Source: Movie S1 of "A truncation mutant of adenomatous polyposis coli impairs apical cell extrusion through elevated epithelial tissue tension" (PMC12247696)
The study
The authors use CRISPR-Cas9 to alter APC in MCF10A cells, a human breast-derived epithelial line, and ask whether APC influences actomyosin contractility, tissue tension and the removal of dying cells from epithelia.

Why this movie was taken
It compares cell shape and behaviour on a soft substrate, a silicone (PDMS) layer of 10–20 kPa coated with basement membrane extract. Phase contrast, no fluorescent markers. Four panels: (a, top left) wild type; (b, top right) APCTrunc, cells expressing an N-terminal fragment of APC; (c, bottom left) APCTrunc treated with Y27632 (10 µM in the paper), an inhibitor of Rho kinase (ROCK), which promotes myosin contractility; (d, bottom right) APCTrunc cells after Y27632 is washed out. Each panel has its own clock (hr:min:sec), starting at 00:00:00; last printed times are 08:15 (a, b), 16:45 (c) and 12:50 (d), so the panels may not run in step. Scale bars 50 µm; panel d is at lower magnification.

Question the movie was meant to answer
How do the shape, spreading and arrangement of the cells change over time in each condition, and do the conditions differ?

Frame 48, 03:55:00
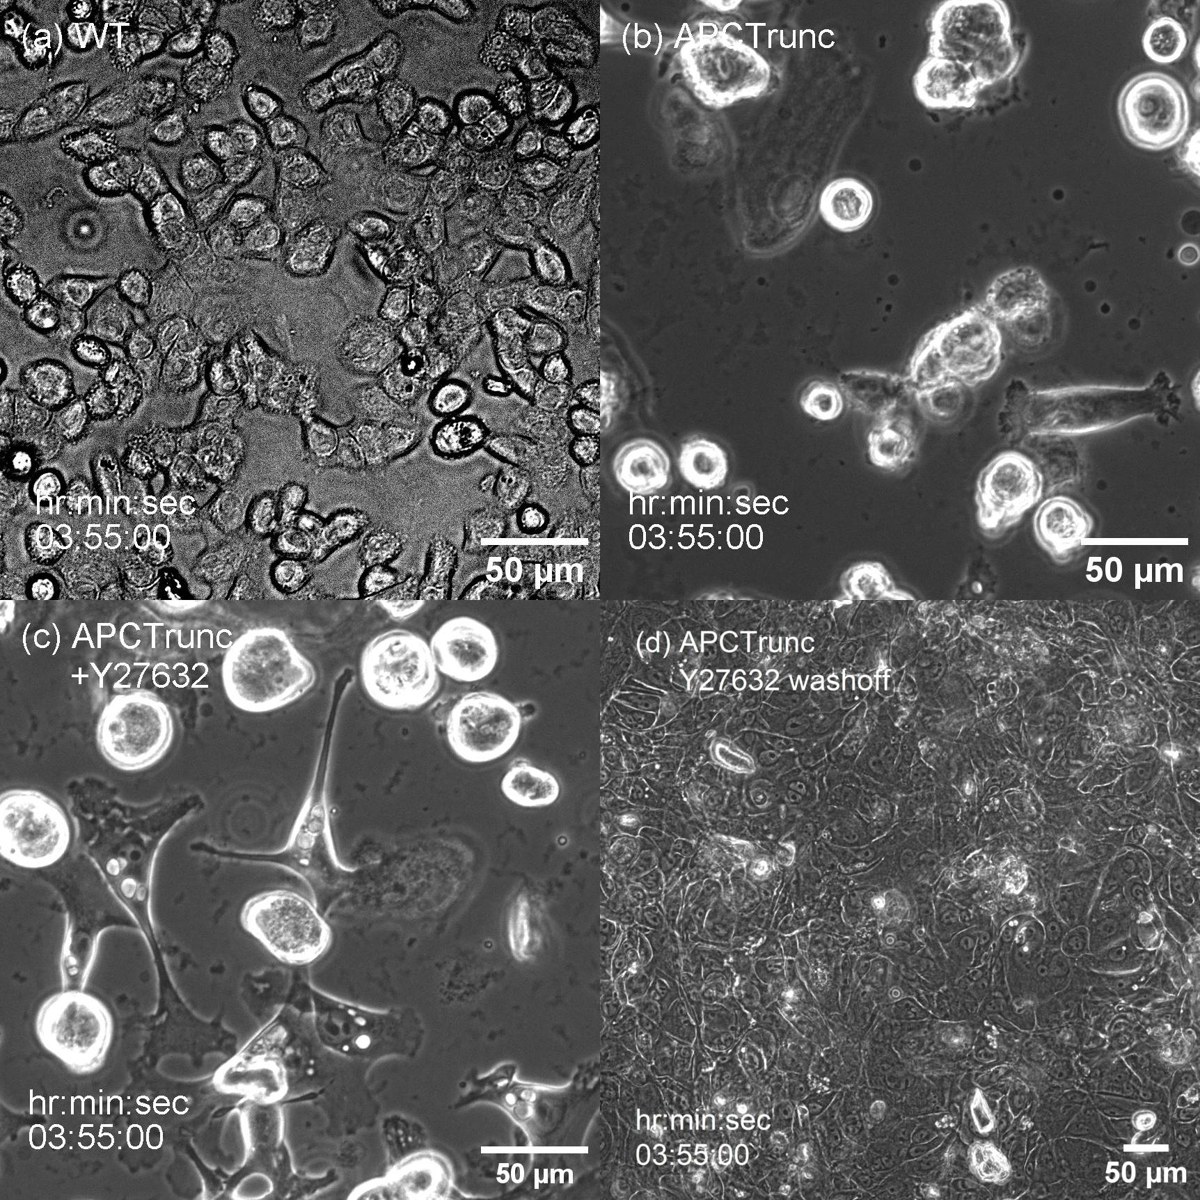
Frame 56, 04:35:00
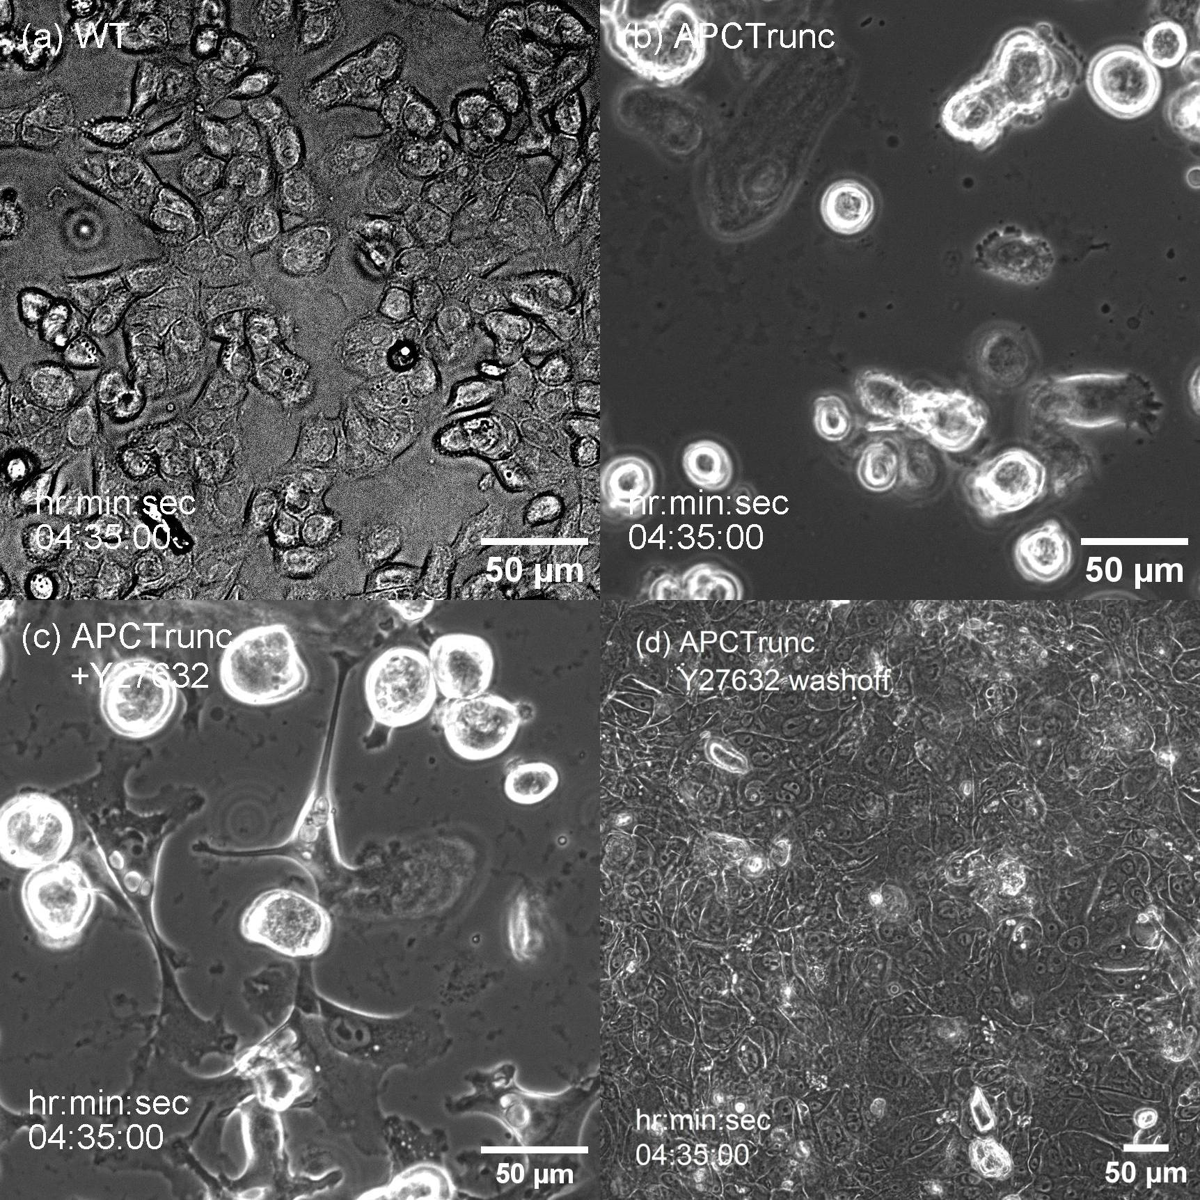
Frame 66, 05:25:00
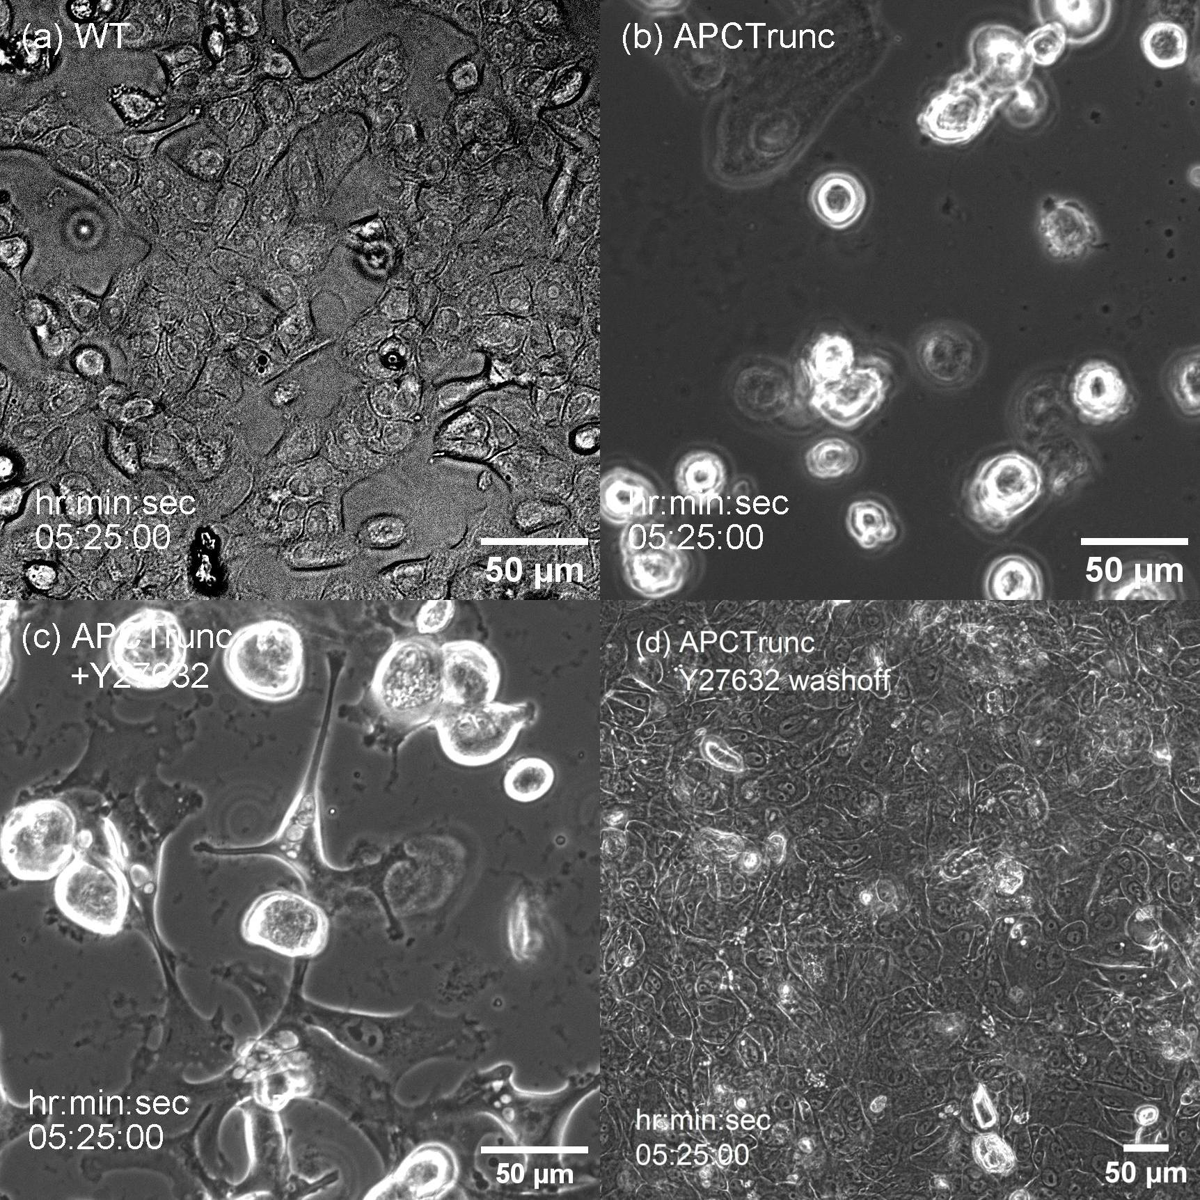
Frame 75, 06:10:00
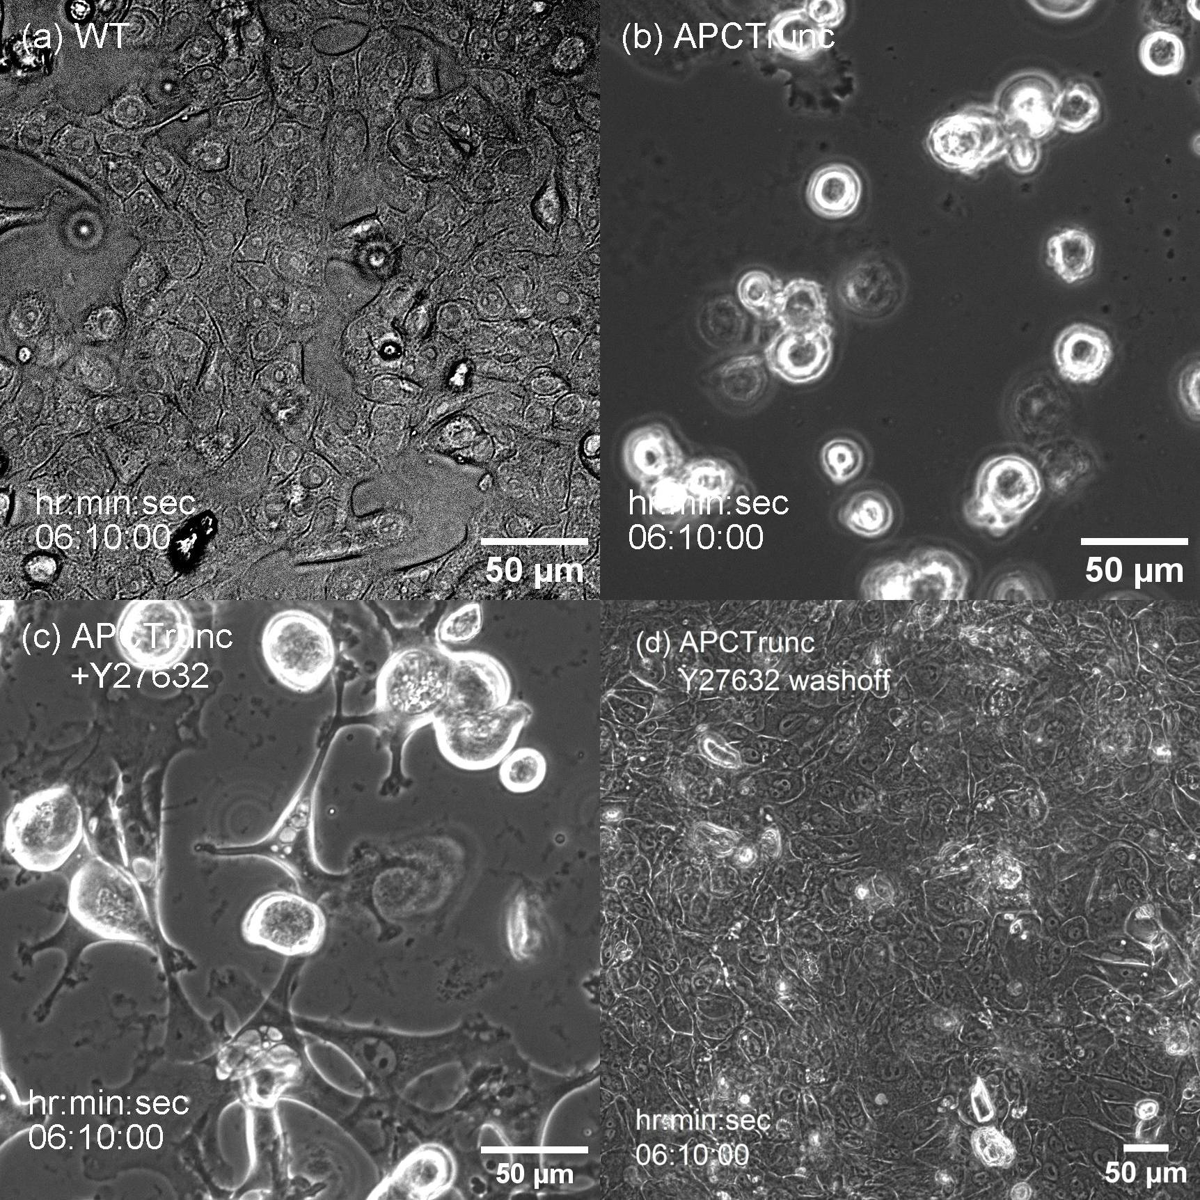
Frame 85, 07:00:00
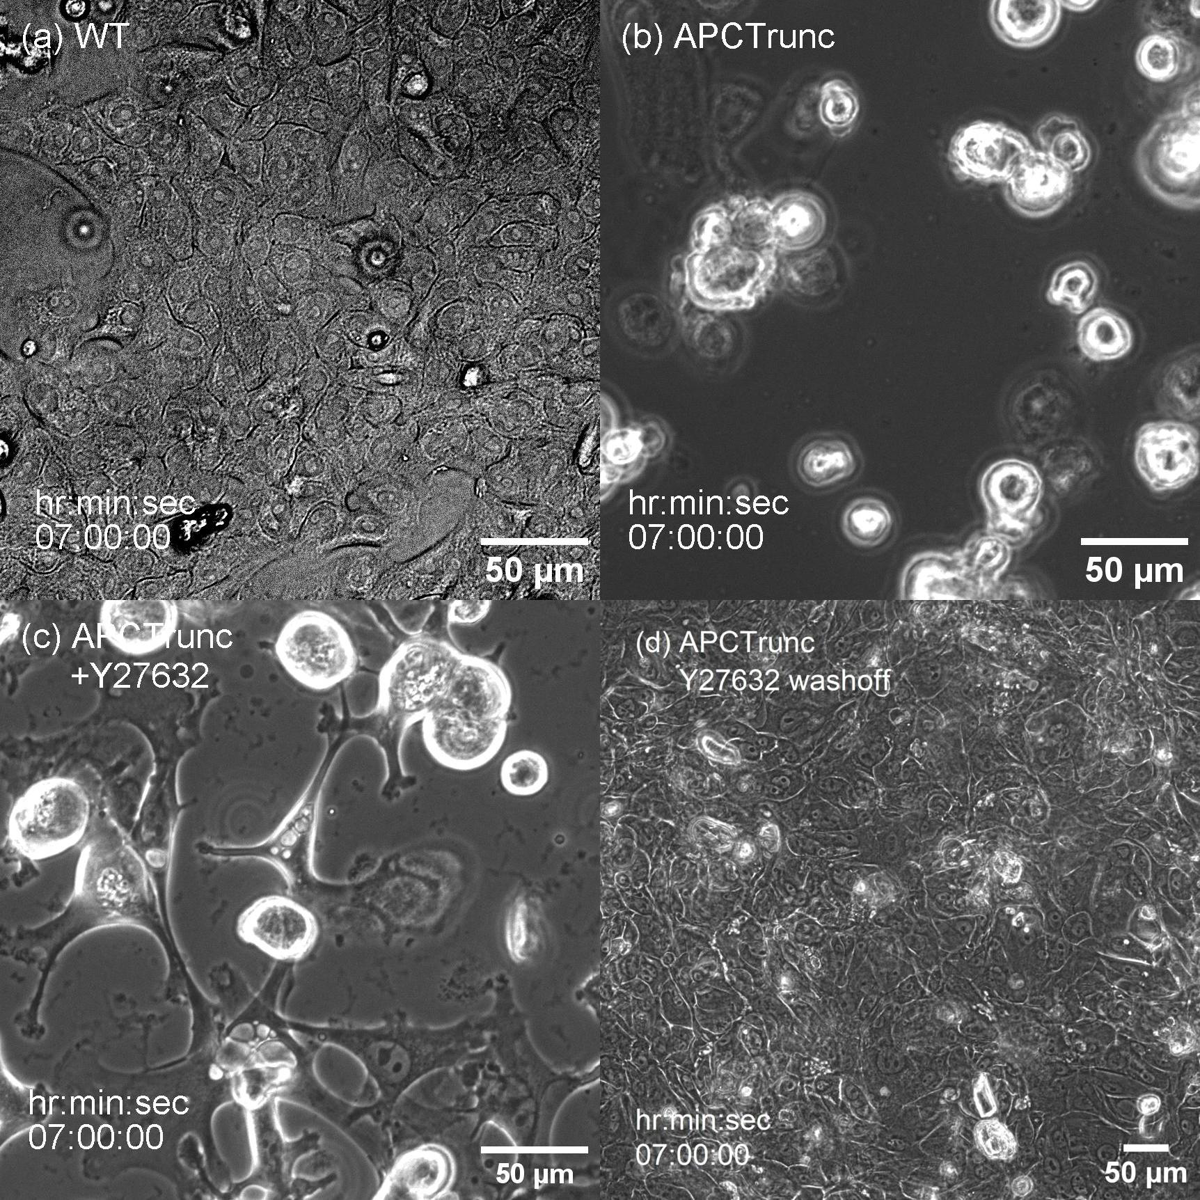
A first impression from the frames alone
Late spreading under ROCK inhibition mostly happens next to already spread neighbours, while isolated balls stay round. Seen: round cells brought against the left branched cell at about 04:15 include one that apparently becomes the teardrop and flattens by 06:45. The upper cluster becomes angular after a neighbour's arm meets it, and the streaked body opens out only after neighbours touch it. Two isolated cells with open matrix around them are still round at 16:45, and one has been a compact ball since about 04:35. Inference: relaxing the cortex may be permissive but not sufficient, so that a spread neighbour supplies a trigger (cadherin signalling, deposited matrix, local stiffening or pull). This goes beyond the simple reading that Y27632 restores spreading cell by cell. Few cells are available, and some cells also began spreading alone early on.

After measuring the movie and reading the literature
Neighbour contact not shown to trigger late flattening
With a contractility blocker, round APC-mutant cells that flatten late were all near or touching other cells, but the film holds almost no healthy isolated late cells to compare them with, two cells flattened alone early, and one ball stayed round for about 12 hours despite touching neighbours, so a neighbour trigger is not shown.

The claim is that, with ROCK inhibited, APC-mutant cells that stay round at first need a spread neighbour to flatten. The test it needs, healthy isolated cells against touching ones late in the film, cannot be run: only one ball stays isolated throughout and nothing shows whether it is alive. What follows is one field scored by eye.

Eight balls flatten or fade after frame 48. Four had clear contact with a spread neighbour first: the teardrop, left, upper-middle and middle balls. Two upper-cluster cells put out processes before meeting the arm named in the claim, which a process from the cluster reaches at frames 67-68. Two could not be ordered. None completed flattening alone, which agrees with the first reader, and cluster cells had other neighbours close by.

The contrast with isolated balls is weak. The first began as an elongated cell, rounded up, and lay against another round cell. The second sat against the arched edge for about two hours without spreading before drifting free, so it is a touching cell that did not respond. The streaked body hardly changed until lamellae reached it, then changed abruptly; spreading and dragging are both possible.

Contact did not act at a fixed delay. The middle ball was touched from frames 18-20 and stayed bright for about 12 hours, with halo loss at frame 190 against frame 72 for the teardrop. Two of two free-standing cells examined spread alone early, showing that contact is not always needed, though not in the late phase.

Several results go against my reading. Two balls standing free in focus at frames 50-66 stayed unspread until neighbours were near. The isolated balls' still interiors would suggest poor health, but a ball just as still later spread.

Crowding offers a simpler account: textured area rises from about 0.47 to 0.67 of the field, so any late event tends to have a neighbour. I put varied delay plus crowding at about 70%; the cause of the delay is untested.

The source paper reports that these cells round up at first contact without drug and form a monolayer with it, with no contact-order analysis. Neighbour-aided spreading on soft gels is known in stem cells with intact contractility. What would be new is an aid from contact under ROCK inhibition, which this film neither shows nor excludes. Sparse seeding with a viability dye would decide it.

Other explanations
1. Spread neighbour is the necessary trigger for late spreading (about 10%). For: 4 of 8 clear contact first, 0 of 8 flattened alone. Against: 2 of 8 put out processes first; M waited about 12 h; ball 2 did not respond during about 2 h of contact; no viable isolated controls.
2. Contact is one aid among several, such as traction or a larger shared footprint (about 15%). For: the teardrop ball was pulled in before spreading; upper-middle ball made a process within about 1 h of contact. Against: in both the new process appeared on the free side; no counterfactual.
3. Other causes (about 5%).
Compatible with any of these: at least one of the two isolated balls is dying or detached (about 60%; ball 1 is compact with almost constant outline, area CV 1.8%; ball 2 is crenated and drifts). Against: the left ball was as still and later spread; no death marker. Also compatible: M's fading and the streaked body are overgrowth or engulfment rather than spreading (about 35%).
Drift, focus or splicing artefact: excluded for drift and splices.

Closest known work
Nearest for the idea: PMC5933002 (opened, passages): human mesenchymal stem cells on 500 Pa gels spread more at higher density, through the substrate and without needing touch. Same: neighbours aid spreading on soft material. Differs: cell type, much softer gel, contraction intact. 
Nearest for the system: PMC12247696 (source, opened): same cells, drug and substrate; contact-linked rounding without drug, monolayer with drug.
PMC2711623 (opened, passages): cells keep stiffness-dependent shape unless very close or in molecular contact; fibrin lets distant neighbours help. Differs in cell type and matrix.
PMC8514103 (opened, passages): HRAS MCF10A layers on soft substrates; Y27632 or blebbistatin prevents dewetting; no contact-order analysis in the passages read.
PMC12442610 and PMC11908352: search openings only, wetting of breast epithelial spheroids.
Left as new: only an untested possibility that contact aids late spreading when ROCK is inhibited.

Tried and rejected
Contact-against-isolated comparison: not possible (one continuously isolated ball). Automatic gap census: floor-limited before f84, not used for contact. Halo-loss timing: worked on cells known to spread (A f5, B f15, teardrop f72) and stayed negative on ball 1, but failed on the upper-middle ball. Texture movement as a sign of life: rejected, since the still left ball later spread; an earlier version misread ball 2 because it rotates. Size as a sign of death: rejected, another small ball spread early. My earlier statement that ball 1 was the only separate round cell after f48 was wrong: top-left and upper-middle balls were also free-standing in focus until about f66-70. S2-S4 not opened.

